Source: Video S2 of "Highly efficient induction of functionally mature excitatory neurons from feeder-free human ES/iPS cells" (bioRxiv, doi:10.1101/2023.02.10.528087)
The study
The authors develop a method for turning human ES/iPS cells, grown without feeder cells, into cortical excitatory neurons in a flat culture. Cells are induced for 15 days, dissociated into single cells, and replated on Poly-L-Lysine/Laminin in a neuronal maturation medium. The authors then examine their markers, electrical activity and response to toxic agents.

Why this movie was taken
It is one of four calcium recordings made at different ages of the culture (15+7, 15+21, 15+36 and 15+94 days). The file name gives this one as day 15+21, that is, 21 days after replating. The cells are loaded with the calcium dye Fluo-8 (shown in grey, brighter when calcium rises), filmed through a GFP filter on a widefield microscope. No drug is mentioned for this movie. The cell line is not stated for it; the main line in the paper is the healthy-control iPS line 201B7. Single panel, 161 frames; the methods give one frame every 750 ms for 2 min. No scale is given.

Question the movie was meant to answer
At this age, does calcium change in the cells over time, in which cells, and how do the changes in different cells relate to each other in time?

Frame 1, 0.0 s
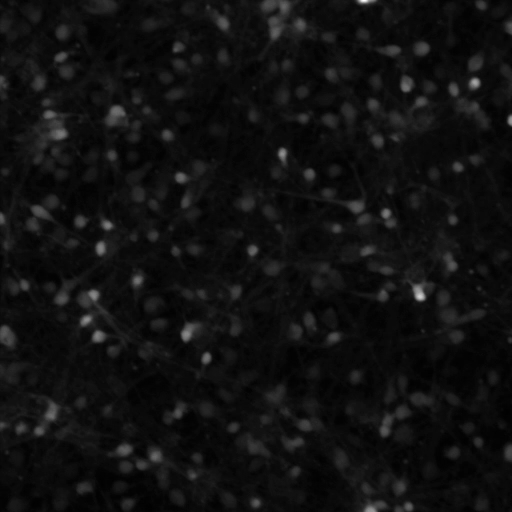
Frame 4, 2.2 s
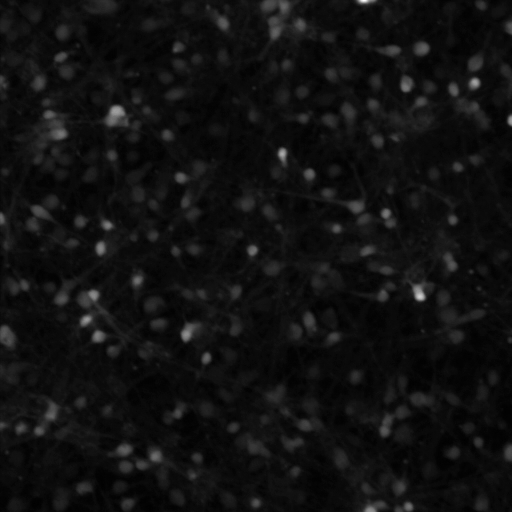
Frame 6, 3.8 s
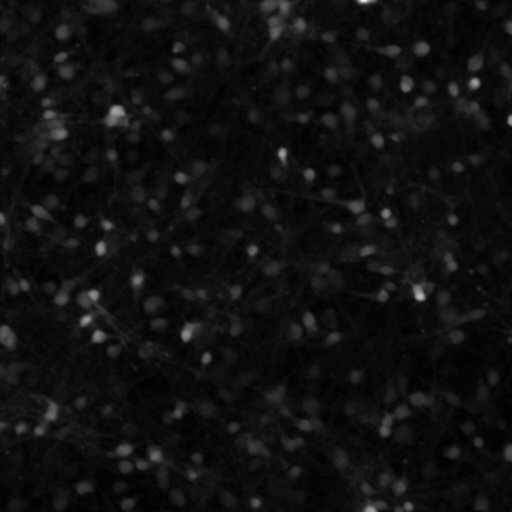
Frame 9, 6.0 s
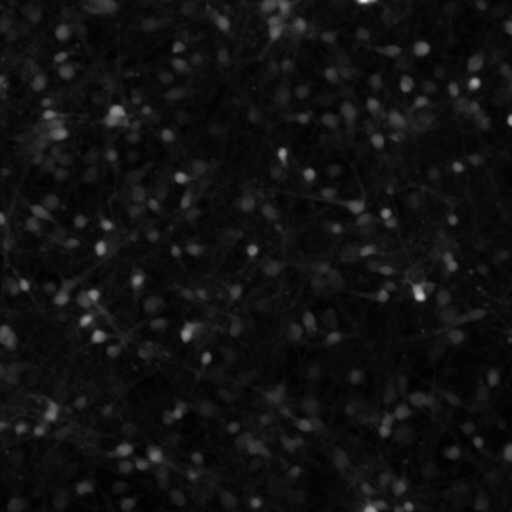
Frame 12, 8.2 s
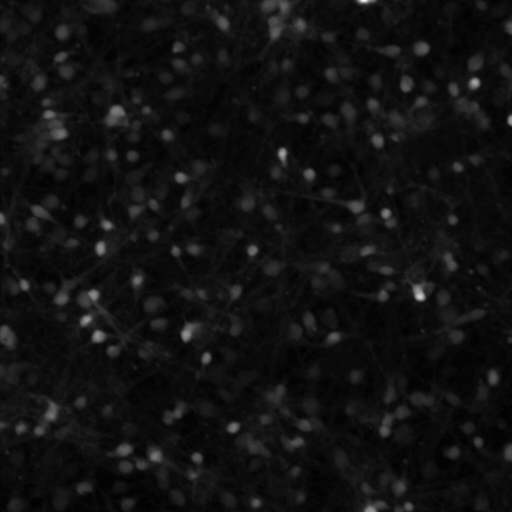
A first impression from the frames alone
Unsynchronized cells cycle in the same period band (about 6 to 10 s) as the later network burst rhythm. Seen: the pair cycles about every 8 s, the tapered neuron every 7 to 10 s, the teardrop about every 6 s and a lower-central soma every 10.4 s, with no shared phase. The earlier comparison found whole-field bursts about every 9 s in the 15+94 culture. Inference: cells may carry intrinsic slow pacemakers before the network is coupled, and synapses may later lock these existing oscillators instead of creating a new rhythm. Similar periods could also be a coincidence, set by calcium clearance or by the 2 min window, which favours detecting cycles of this length.

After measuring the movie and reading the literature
Few neurons cycle regularly; later rhythm match unproven
In this three-week human neuron culture most cells flicker irregularly and independently, only about 9 of 362 keep a clearly regular beat (5 to 10.5 seconds), and because the next, 36-day recording already pulses about every 2 seconds, their likeness to the 9-second rhythm of the oldest culture is no evidence that synapses simply lock these cells together.

Limits first. Nothing available shows whether any cycle at 15+21 is cell-intrinsic, or what later happens to these cells: there is no drug, no repeated imaging of a well, one field per age, and 0.75 s sampling.

What is seen: the cells that the first reader picked out do cycle. The teardrop neuron rises every 5.8 s, the tapered neuron every 8.25 s, a touching pair every 8.3 s and a lower-central soma every 10.3 s, with interval variation of 11 to 18%, beating red noise. They share no phase, and well-separated cells are not co-active beyond chance; near neighbours are, perhaps only through light spill. The authors say the same in words: 'only spontaneous firing-like Ca flux'.

What does not hold is the generalisation. With at least eight events and an interval CV up to 0.25, 9 of 362 cells are regular, against at most 2.9 expected from random firing seen through the same detector. A looser test gave 54 of 324, but random trains also passed it up to 12.7% of the time, so I withdraw that count and an age trend drawn from it. The recording favours this range: 3 s cycles are mostly lost, while random trains of almost any rate return median intervals of 7 to 12 s. The nine cells run from 5.2 to 10.5 s; one lies within 0.8 s of the later 9.3 s burst interval. At 15+7 and 15+36, regular cells barely reach or do not exceed chance.

The proposed mechanism, synapses locking existing slow oscillators, also meets a difficulty in the series. The earliest synchronised field, 15+36, pulses about every 2.1 s. Lamp flicker fails as its main source: brightness explains 17% of the modulation map, against 93.5% for injected flicker. The rhythm could still be aliased, and somata and neuropil are modulated alike. The paper's raster at that age marks synchronised events mostly about 2 s apart, with longer gaps. At 15+94 the interval is 9.3 s, and 1640 of 1702 detected events fall on bursts, against 34% by chance. So the cell interval did not simply become the first network interval. Kirwan and colleagues saw burst frequency rise then fall in human cortical cultures, with asynchronous transients surviving receptor block; a model derives network bursts from coupled oscillating cells with adaptation.

I conclude that a few truly regular, unsynchronised cells exist, that the authors already describe the asynchronous state, and that the match with the oldest culture is probably coincidence. A small pacemaker subset, or late convergence of periods, is not excluded.

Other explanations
(1) Intrinsic 5-10 s pacemakers later locked by synapses: about 10%. For: 9 of 362 regular cells before coupling; asynchronous events remain under CNQX at 15+36 (Fig 2A). Against: the earliest synchronised field has about 2 s; 1 of 9 cells within 0.8 s of 9.3 s; too few regular cells to represent the culture. Not excluded: a late slowing to the cells' own period, or a small pacemaker subset.
(2) Dye kinetics, sampling and window create the apparent common band in irregular cells: about 80% as a contribution, overlapping with the best explanation. It does not create the few cells with CV near 0.11 (at CV<=0.15 by upstrokes, 3 seen, 0 expected).
(3) Codec, movement or lamp artefact makes the 15+21 cycles: under 3%; cells differ in period and phase.
(4) Weak local coupling drives some cycles: about 10%; neighbours correlate (mean r 0.30 below 15 px), confounded by light spill.
(5) Some rhythmic cells are not neurons: about 10%; no marker in the movie, though the paper gives about 99% MAP2-positive by three weeks.

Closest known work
Nearest: PMC4582178 (Kirwan 2015; opened, passages). hPSC cortical cultures; synchronised burst frequency rises to 0.18 Hz at day 70, then declines; CNQX/APV abolish synchrony but leave asynchronous transients. Same: asynchronous residue, network interval changing with age. Differs: passages read give no single-cell periods before coupling. What is left as new: only a count of regular cells (9 of 362) at one asynchronous age, in one field.
PMC6739638 (opened, passages): dissociated organoid neurons, almost all transients non-synchronised at 16 days, synchronised bursts at 30 days, blocked by CNQX. Same transition, no such periods in passages read.
PMC5808224 (opened, passages): model in which coupled oscillatory adapting neurons give network bursts whose interval depends on adaptation recovery; oscillators-then-network is thus an existing idea.
PMC7922860 (opened, passages): spontaneous calcium oscillations in iPSC cortical neurons, different question.
PMC13385724, PMC10560759, PMC5671755: search result only, not opened.

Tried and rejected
Withdrawn: the 54 of 324 'regular' count and the age comparison built on it (13.5, 7.9, 8.6 s), after random trains passed the same test up to 12.7% of the time; replaced by the strict count. The earlier upstroke FDR gave 8 cells at 6-10.5 s.
Spectral test: 16 of 247 active cells pass FDR 10% at 15+21, but several hits are 2.0 s, near the test's upper frequency limit; 23 of 111 pass at 15+7, mostly at 2-8 s, which I do not trust.
Field synchrony at 15+21 looked significant (90.9 v 29); cutting edges did not remove it (59.4 v 29.5), spacing cells did. Blanking keyframes gave 172.7 v 26.7 but is invalid, since it adds shared variance. Spaced cells at 15+36 do co-vary (p=0.012).
First injection script crashed. Upstroke detector blind to regular cycles of 4 s and less.

